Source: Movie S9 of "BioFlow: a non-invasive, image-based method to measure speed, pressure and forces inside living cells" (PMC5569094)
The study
The authors develop software that estimates velocity, pressure and forces inside a moving cell from fluorescence movies, using a fluid model of the cell interior. They test it on trophozoites of the parasite Entamoeba histolytica (strain HM1:IMSS), which migrate in an amoeboid way.

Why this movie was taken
It is the drug challenge. Latrunculin B (spelled "Latranculin B" in the paper; 100 nM in the medium) is used to halt actin polymerisation. One parasite is shown in a single greyscale panel. The signal is fluorescent Cytochalasin D (Bodipy-TMR conjugate, 50 nM), which binds the barbed ends of actin filaments and labels the actin bulk in the cytoplasm; it does not mark the outer membrane. 2D spinning-disk confocal, 63x objective, 50 to 100 ms exposure with no delay between time points; acquisition pixel size 0.16 µm. The exact frame interval and the moment of drug addition are not stated for this movie, and many frames in the file are repeats.

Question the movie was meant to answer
Do the parasite's shape, movement and internal flow change when Latrunculin B is added, and if so how?

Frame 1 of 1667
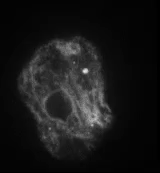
This is a single *Entamoeba histolytica* trophozoite, an amoeba that crawls by coupling a contractile actin cortex to a fluid interior. In other work on this parasite, actomyosin contraction raises internal pressure, the membrane detaches locally from the cortex as a bleb, cytoplasm streams in, and new actin assembles beneath the bare membrane. That last step needs free actin monomers, which Latrunculin B sequesters, so the drug tests how far shape, crawling and internal flow depend on continued polymerisation.

Here the actin system is still richly organised. Cytochalasin D labels a patchy cortical layer, a dense cap at one end, and streaks running along the cell axis that converge on a bright, ruffled flank, perhaps a contractile or retracting region. The streaks may be cytoplasm aligned by flow, but one frame cannot show movement. A large compartment excludes the probe and is outlined by it; it is probably a vacuole, since its tapered lower end suggests a soft body squeezed by its surroundings, though the nucleus is not ruled out. The compact bright spots could be probe-rich vesicles or actin aggregates. The dim, thinly labelled lobe beyond the vacuole may be cytoplasm poor in actin, such as a recent protrusion. The irregular outline fits an active cell, but whether the drug is already present is unknown.

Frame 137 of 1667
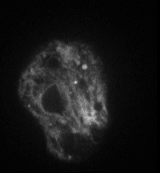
The parasite is reshaping itself without crawling: its body stays in place while its interior is slowly rearranged. The ruffled flank draws inward and smooths, and the notch between main body and dim lobe deepens, which fits local cortical contraction, although a loss of outward pressure could look similar. Inside, the large compartment shifts slightly away from the bright streaks, narrows, and goes from rounded to pointed at its upper end, with a straight side facing them. This strengthens the vacuole reading: a soft body is probably being pressed or sheared by neighbouring cytoplasm, though it may also be tilting through the optical section. A small round vacuole also becomes distinct in the flank.

The streaks persist in place, so they look more like a lasting actin-rich scaffold than a fast stream. The actin cap loosens and spreads inward. The lobe gains a sharper labelled margin on one side but does not advance. The drug's presence cannot be judged yet.

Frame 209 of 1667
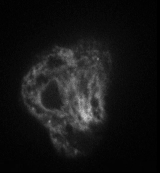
The parasite breaks a long quiet phase with an abrupt protrusion. For most of the interval its compact bright spots fade, one after another, probably drifting out of the optical section, and the rear lobe draws in a little. Shortly before the lobe appears, the front margin pulls back slightly and a diffuse haze grows ahead of the end that will protrude, so the protrusion probably starts above or below the section. Then a thin, faintly labelled lobe pushes beyond the old margin beside the actin cap. Its sparse probe and lack of a dense labelled edge fit a pressure-driven bleb that cytoplasm enters before a new cortex forms, though a flat actin-poor extension is possible.

The rest of the body gives way in step: the opposite side and ruffled flank draw inward, the lower lobe shortens, and the large vacuole shifts toward the protruding end. This suggests contraction is driving cytoplasm forward. The streaks now reach further toward the new lobe and have begun to swing toward it, so my lasting-scaffold reading needs softening: flow or tension probably aligns them too. The cell can still generate force, but that does not settle whether Latrunculin B is present.

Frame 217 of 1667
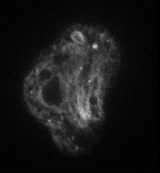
The parasite turns its initial protrusion into a filled, advancing lobe as cytoplasm and organelles move in. A labelled body first appears near the advancing tip, then becomes a teardrop with its tail pointing back into the lobe, and finally rounds into an oval ring around a darker centre. Flow probably stretched it and its surface tension or elasticity restored it. It could be an actin-coated vacuole, though a deformed nucleus, or tilt through the section, remains possible. A bright compact vesicle appears behind it, then barely moves, so the surge slows.

This cargo favours a pressure-driven lobe over the flat, actin-poor extension I considered. Faint patches along its outer edge may mark early cortex assembly. The streaks extend toward the lobe while their bright base stays put, fitting flow drawn from an anchored, perhaps contractile rear. The side holding the large vacuole draws in slightly. Internal flow and force generation persist, with no sign yet of an actin-drug arrest.

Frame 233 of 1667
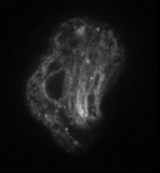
The parasite turns its bleb-like surge into forward movement of most of its body while a cortex begins to form at the new front. A thin labelled rim appears early around the lobe tip, probably actin assembling beneath the membrane, although existing filaments carried in by flow could contribute. The lobe bulges quickly, then advances more slowly as its rim persists and a shoulder forms at its base, perhaps because the cortex there is stiffer.

Small vesicles among the streaks drift forward, the leading one further than the one behind, while the streaks' bright base does not advance, so the cell reaches its greatest length here. This gradient fits cytoplasm flowing past an anchored rear. The large vacuole also moves forward, and its neighbour flattens from round to crescent-shaped against it, supporting compression of soft compartments. Both flanks and the rear lobe draw in. The oval body at the front loses its dark centre, probably by leaving the section, so its earlier "rounding" is less certain. Flow and contraction still work, with no clear drug arrest.

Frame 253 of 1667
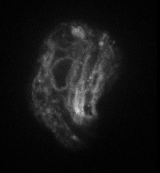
The parasite's forward surge stalls: its front stops advancing and draws back slightly while the interior keeps shifting forward. The large vacuole moves steadily toward the front and inward, by about half its own length. It domes at its leading end and narrows behind, becoming about twice as long as wide, while its straight side keeps tilting with the streaks. This suits a soft body being squeezed from the rear and both sides: the outer flank moves inward, the rear lobe retracts, and the bright streak base is drawn sideways toward the vacuole side by about as much as that flank moves in. Contraction across the waist is therefore probably driving the shift.

Flow has become uneven. A vesicle among the streaks that drifted forward before now barely moves, and the streak base does not advance at all. The thin front rim fades and the body beside it brightens, so either the new cortex is being lost or the front is leaving the optical section; my reading of early cortex assembly is now weaker. A bright vesicle also enters near the front and stays put. A stall fits falling pressure, cortical resistance or early drug action, but ordinary cycling between surge and pause would look the same.

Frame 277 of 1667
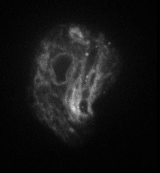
The parasite keeps contracting at its rear without advancing its front, so it shortens rather than crawls. The rear lobe retracts gradually, the outer flank beside it draws in, and the streaks' bright base keeps drifting sideways into the cell without advancing. The front edge stays stalled or recedes slightly, while the flank ahead of the large vacuole bulges a little, probably taking up displaced cytoplasm.

The large vacuole creeps forward and stays pear-shaped, broad in front with a pinched rear, supporting squeezing from behind. At the streak base, an elongated compartment rounds up behind a clearer partition. A speck sits at different positions inside it, suggesting a particle moving in a fluid lumen, although it could be several specks crossing the section.

The front oval body regains its dark centre, supporting focus rather than restructuring as the reason it vanished. A bright vesicle appears beside the streaks, then hardly moves, so local flow is weak. Contraction persists without front growth; early drug action and an ordinary pause both remain possible.

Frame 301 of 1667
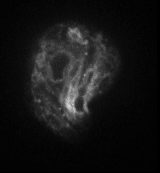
The parasite keeps contracting at its rear without extending its front, so it becomes shorter and rounder instead of crawling. The rear lobe retracts steadily and the notch beside the streak base moves inward. The outer flank beside the large vacuole, which had been drawing in, now bulges slightly outward, probably taking up displaced cytoplasm.

The interior shifts mostly as a coherent mass. The streak base, its dark compartment, the large vacuole and a vesicle newly visible in the rear lobe all drift slowly toward that flank and slightly forward, while the front oval body and the vesicle behind it hardly move. The streaks therefore tilt, suggesting a connected, gel-like network being pulled rather than cytoplasm streaming through a fixed one. The base, which had moved only sideways, now advances too and is one of the most mobile regions, so the rear no longer acts as an anchor.

Rounding with continued contraction but no new protrusion would fit impaired actin assembly under Latrunculin B. An ordinary pause or weaker adhesion would also fit, and the persistent streaks show that the actin network has not collapsed.

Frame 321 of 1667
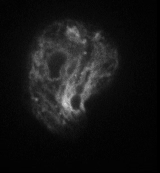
The parasite keeps shifting as a connected body, with slight rotation, and shows little sign of internal streaming. The streak base moves most toward the outer flank beside the large vacuole, the vacuole and rear-lobe vesicle follow, and the front oval body moves least, so the streaks tilt further. Specks among the streaks drift sideways with them but barely travel along them, which strengthens the view of a gel-like network carried as a unit.

The cell margins move with this interior: the vacuole-side flank extends slightly, while the opposite flank and rear lobe draw in. This asymmetry suggests slow displacement, not just the rounding I stressed before. The front also swells a little under a faint margin, possibly because rear contraction still pushes cytoplasm into it. The streak-base compartment rounds further, fitting a soft, fluid-filled vacuole under less axial stretch.

A sharper labelled rim on the retreating flank may be cortex gathering as it shortens, or a focus change. Weak flow fits early Latrunculin B action, but persistent streaks and movement rule out complete arrest.

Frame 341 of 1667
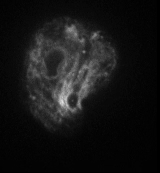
The parasite keeps moving slowly as one body toward the vacuole-side flank and slightly forward, with little sign of streaming. The streak base, its compartment and the large vacuole shift together; the vacuole-side flank advances with them and the opposite flank follows by less, so the cell broadens a little. The front margin creeps ahead, but the front oval body still lags behind the base and the streaks tilt by about two more degrees, so the slight rotation continues. Drift of the field could contribute to the shared motion, but the vesicle behind the oval body moves only about two thirds as far as the base, so the cell is also deforming.

This fits a connected, gel-like interior carried by residual contraction, with no new bleb driving it. The large vacuole keeps its pear shape, broad in front with a narrow rear, so it is probably still squeezed from behind. A speck appears late inside the streak-base compartment, consistent with a particle in a fluid-filled vacuole. The labelled band reaching the retreating flank breaks down to a spot, through filament loss or a focus change. Latrunculin B action remains unproven.

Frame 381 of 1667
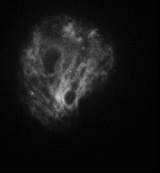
The parasite keeps gliding slowly forward and toward the vacuole-side flank, now more nearly as one unit. The vesicle behind the front oval body, which had lagged, keeps pace with the streak base, and a speck among the streaks moves with them rather than along them. This strengthens the picture of a connected, gel-like interior with little streaming, although field drift could supply part of the shared motion. Drift alone does not explain why the vacuole-side flank advances further than the opposite flank retreats; the cell is widening slightly, perhaps by taking up cytoplasm from the shortening rear lobe.

Inside the streak-base compartment, the speck changes position back and forth, then disappears. A particle jostling in a fluid-filled vacuole and leaving the section is likely, so local fluidity persists where the surrounding network is stiff. The large vacuole's outline blurs, probably a change in depth.

No bleb forms, yet the streaks persist: fitting weakened actin turnover, but also an ordinary slow phase.

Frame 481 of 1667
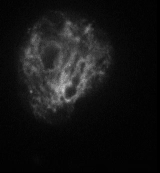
The parasite turns its slow shift into mainly forward movement, as its rear contracts and its front swells modestly. The front margin moves ahead gradually, mostly early on, and encloses a probe-poor zone, which fits pressure pushing cytoplasm forward rather than dense actin growth. The vacuole-side flank slows almost to a halt while the opposite flank draws in, so my earlier "widening" stops and slightly reverses.

The streak base and a speck among the streaks advance together, still favouring a connected gel over streaming, and the streaks stop tilting. The large vacuole moves less than half as far as the base, the actin-rich patch near the front hardly advances and the rear-lobe vesicle nearly stops, so the cell is compressing along its axis; field drift cannot explain these differences. The streak-base compartment shortens too, as a soft vacuole would under axial squeezing, and a small dark vacuole appears beside it late.

Oblique streaks in the rear lobe become patchier. Latrunculin B could be thinning the filaments, but the signal dims overall, so focus or bleaching may contribute. The surviving central streaks show that drug arrest is not complete.

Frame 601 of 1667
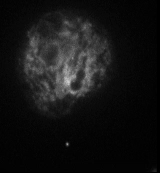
The parasite shortens and rounds again: its rear retracts steadily while its front margin holds still, so contraction is compacting the cell rather than moving it. At the same time the interior begins to turn. The streaks swing back by about five degrees: their base and a speck among them shift forward and now away from the vacuole-side flank, reversing their earlier sideways drift, while cytoplasm on that flank slips rearward and cytoplasm on the opposite flank moves forward. The large vacuole, nearer the pivot, moves much less. The gel-like interior is therefore probably turning as a piece while it is squeezed along its axis. The dark compartments along the streaks crowd together until two nearly touch, as expected if soft vacuoles are squeezed; the frames do not show fusion.

A thin labelled margin outlines the probe-poor front zone, and a similar zone lies at the rear. Both could be old blebs or cytoplasm cleared of actin, with cortex remaining around them. The large vacuole loses contrast and its outline shrinks, probably through a change in depth. Rounding without new protrusion increasingly fits Latrunculin B, but the persistent central streaks show partial impairment at most, and a natural pause remains possible.

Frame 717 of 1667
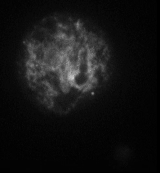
The parasite has rounded into a passive-looking body that turns slowly in place, with neither crawling nor visible streaming. Actin-rich patches at the front shift toward the vacuole-side flank, that flank's bright cytoplasm drops rearward, and the streak base and its compartments swing the opposite way and forward, so the streaks lose about ten more degrees of tilt. These opposed movements suit a connected gel rotating as a unit, perhaps on weakened adhesion. The large vacuole stays nearly still, as it would near the pivot.

Rotation is not everything: the rear margin still draws in a little and the cell shortens until it is almost as wide as long, and a widening probe-poor zone separates the streak base from the rear margin, where a thin, nearly straight labelled edge becomes clear. The actin network is probably pulling away from the surface, leaving sparse cortex behind. The two streak-base compartments now form a keyhole outline, but contact, overlap or fusion cannot be distinguished. The large vacuole fades into its surroundings, probably by leaving focus.

Rounding without protrusion fits Latrunculin B, though the surviving streaks mean incomplete actin loss.

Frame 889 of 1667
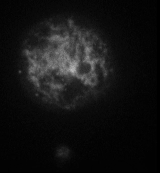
The parasite keeps turning slowly as a rounded body while its actin network retracts further inward. The front actin patches shift toward the vacuole-side flank and that flank's cytoplasm moves rearward, continuing the earlier rotation. A bright spot at that flank's edge travels with them for most of the interval, so surface and interior probably turn together rather than cytoplasm circulating within. A free body drifts past the rear against the turn there, so simple drag from it seems unlikely.

The streak base moves forward more than rotation explains, and a tongue of labelled cytoplasm behind it withdraws or leaves focus. The rear margin also draws in, and its straight edge becomes curved and more diffuse, suggesting relaxed cortical tension.

A labelled partition separates the two streak-base compartments, arguing against fusion. The rear one rounds up while the other narrows and fades among weakening streaks. Less axial tension and filament loss fit Latrunculin B, but a focus shift could mimic the fading.

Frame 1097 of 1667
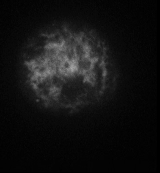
The parasite stays rounded and keeps turning, more slowly than before, while its actin network compacts and leaves wider probe-poor zones around it. The vacuole-side flank drops rearward and the streak-base compartment edges forward around a nearly still bright base, continuing the rotation. The outline itself slips slightly rearward and away from the vacuole side without the base following, so the surface and the network no longer move together. The front actin patches travel with the front margin toward the base, so the network closes up by about a tenth along this line, probably by contracting or collapsing inward. The rear zone becomes broader and darker, and a long labelled strand, separated from the main network by a dark cleft, gradually emerges along the flank opposite the vacuole side. Faint signal beyond it suggests the strand is cortex or cytoplasm detached from the surface, though it could be rotating into the section.

The round compartment loses contrast, regains it and fades again, pointing to small depth changes, not filament loss. No bleb forms and streaming is not evident, even as a free body drifts past, so the parasite is not simply being swept along. Latrunculin B limiting actin renewal while residual myosin pulls would fit, but this is inferred.

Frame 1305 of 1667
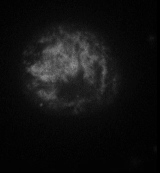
The parasite's actin network is breaking into separate blocks inside a rounded surface that barely changes. The left-behind rearward patch on the vacuole side loses most of its labelled bridge to the central mass, and a probe-poor gap widens between them. Another dark cleft gradually opens beside the streak base, joining the rear probe-poor zone. The central mass meanwhile becomes smoother-edged and more uniform. Residual contraction tearing a poorly renewed network would fit, although depth changes could also expose the gaps, since both the small hole in the base and the round compartment fade.

Slow turning persists: the front ledge and flank tip shift rearward, and the rear margin swings away from the vacuole side. The rearward patch instead draws toward the vacuole-side flank, so the cell no longer turns as one connected gel, as I described earlier. Faint patches outside the long strand sharpen, supporting an actin layer separated from the surface. Fragmentation without blebbing strengthens the case for Latrunculin B, but substantial labelled actin remains.

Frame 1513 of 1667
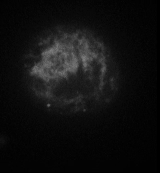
The parasite is now almost static: its rounded outline holds, no bleb forms, and its actin is being lost or rearranged piecemeal. The separated rearward patch on the vacuole side fades gradually into haze, and the tongue beside the cleft shortens and dims at its rear. The central mass dims less, so bleaching alone is unlikely, although these parts could be leaving the section. Filaments turning over without replacement would fit Latrunculin B. The central mass also loses the uniformity I noted last time, becoming mottled with a dimmer middle, perhaps where filaments thin or dark vacuoles enter focus.

A bright spot at the rear surface moves steadily away from the vacuole side while the central mass shifts only slightly. This continues the slow turning, though the surface may now slip past the interior. Free bodies sweep past the rear in the opposite direction while the cell stays put, so it is probably still attached. Streaming and crawling have effectively ceased, but the labelled actin has not disappeared.

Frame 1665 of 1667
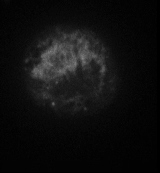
The parasite ends nearly motionless: its rounded outline holds, no bleb forms, and the central actin mass stays in place. Two faint specks appear in the probe-poor zone behind that mass and then barely move, so streaming there is negligible and the zone may be gelled or simply without driving pressure. One bright spot at the rear surface still creeps steadily away from the vacuole side, but a second rear spot moves only slightly. This weakens my suggestion that the whole surface was turning past the interior; local cortical movement or a loosely attached particle is likelier.

Actin-rich outer parts keep thinning: the tongue beside the cleft withdraws, and the lower part of the long strand and the patches outside it lose about a sixth of their signal while the central mass loses almost none. Unreplaced filament loss fits, with bleaching or depth as partial causes.

Across the movie, blebbing and forward flow give way to rounding, actin retraction and near-arrest. In other work, the same dose of Latrunculin B made this parasite more spherical, with actin-rich structures lost and actin aggregated inside the cell (PMC5986921), much like this end state. That fits blocked actin renewal while older filaments survive, though without the addition time the link remains inferred.

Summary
*Entamoeba* crawls by contracting an actomyosin cortex around a fluid interior. In other work, the resulting pressure gradients fill blebs and pseudopods (PMC11302856), which need new actin to rebuild their cortex. Times are frame numbers, because the frame interval is unknown and many frames repeat.

At frames 1–137 the parasite stays in place, elongated and actin-rich. At 202–233 it pushes out a probe-poor, bleb-like lobe, which cytoplasm and vesicles fill, and most of the body follows. At about 253 the front stalls while the waist and rear keep contracting. From 277 to 481 the rear shortens without another clear bleb, the cell shifts slowly, and its interior moves mostly as a connected, deforming gel whose streaks tilt until about 361. By 481–601 the interior starts to turn back the other way, and by 717–889 the cell is round and turning in place, about a quarter shorter than at its longest, with streaks weakening and probe-poor zones widening. From 1097 to 1665 the labelled network draws inward, splits into blocks and partly fades, while the outline barely changes. Residual contraction of a poorly renewed network probably explains this, though changes in depth and bleaching contribute to some of the losses.

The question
Partly answered. Shape, movement and internal flow all change: the parasite goes from elongated and protruding (209–233) to round and nearly static (889–1665). Vesicles drift forward past a slower rear at 217–233, but by 321–381 specks move with the network, and by 1665 they hardly move. Crawling gives way to slow displacement, then turning in place. This order fits Latrunculin B blocking actin renewal, with older filaments surviving. The same dose made this parasite more spherical, with actin aggregated inside, in other work (PMC5986921). A freely moving parasite in the same study (Movie S4) keeps protruding; it rounds only briefly and never settles, whereas this one stays round from about 530 to the end.

The movie cannot prove the cause. The time of drug addition is unknown, the comparison cell may not share its time scale, and weaker adhesion or light damage could contribute. Cytochalasin D itself caps barbed ends, but the Movie S4 parasite carries it too and still crawls. Flow was not mapped as a full velocity field.

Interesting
First, the actin network separates from a surface that stays round (889–1665). Its dense part shrinks from about half of the cell section (382) to a third (1665), while the cell section hardly changes after 800. Contraction may pull it off a weakened attachment, leaving a thin cortex. I am fairly sure the labelled mass is redistributed, but unsure of the cause. Labelling membrane and myosin in 3D, with and without myosin inhibition, would test this.

Second, soft compartments change shape with the cell's mechanics: the large one goes from rounded to pear-shaped, mostly during the surge and stall (209–253), and the streak-base one goes from elongated to round (253–889). They might report local stress. I am moderately sure they deform, but the large one's outline also shrinks steadily, so movement or tilt through the section contributes. Volumetric imaging with vacuole and nuclear markers, during controlled compression, would test this.

Third, the parasite turns slowly as crawling stops (481–1305), by roughly 25–50 degrees in all, in the opposite sense to the earlier tilting of its streaks and further inside than at the rim. Residual cortical tension on few adhesions could cause this, as could external flow, although at 889 a free body drifts against the turn. I am confident of the turning until the network fragments, but not of its driver. Tracking beads, adhesions and surface markers in still medium would separate these.

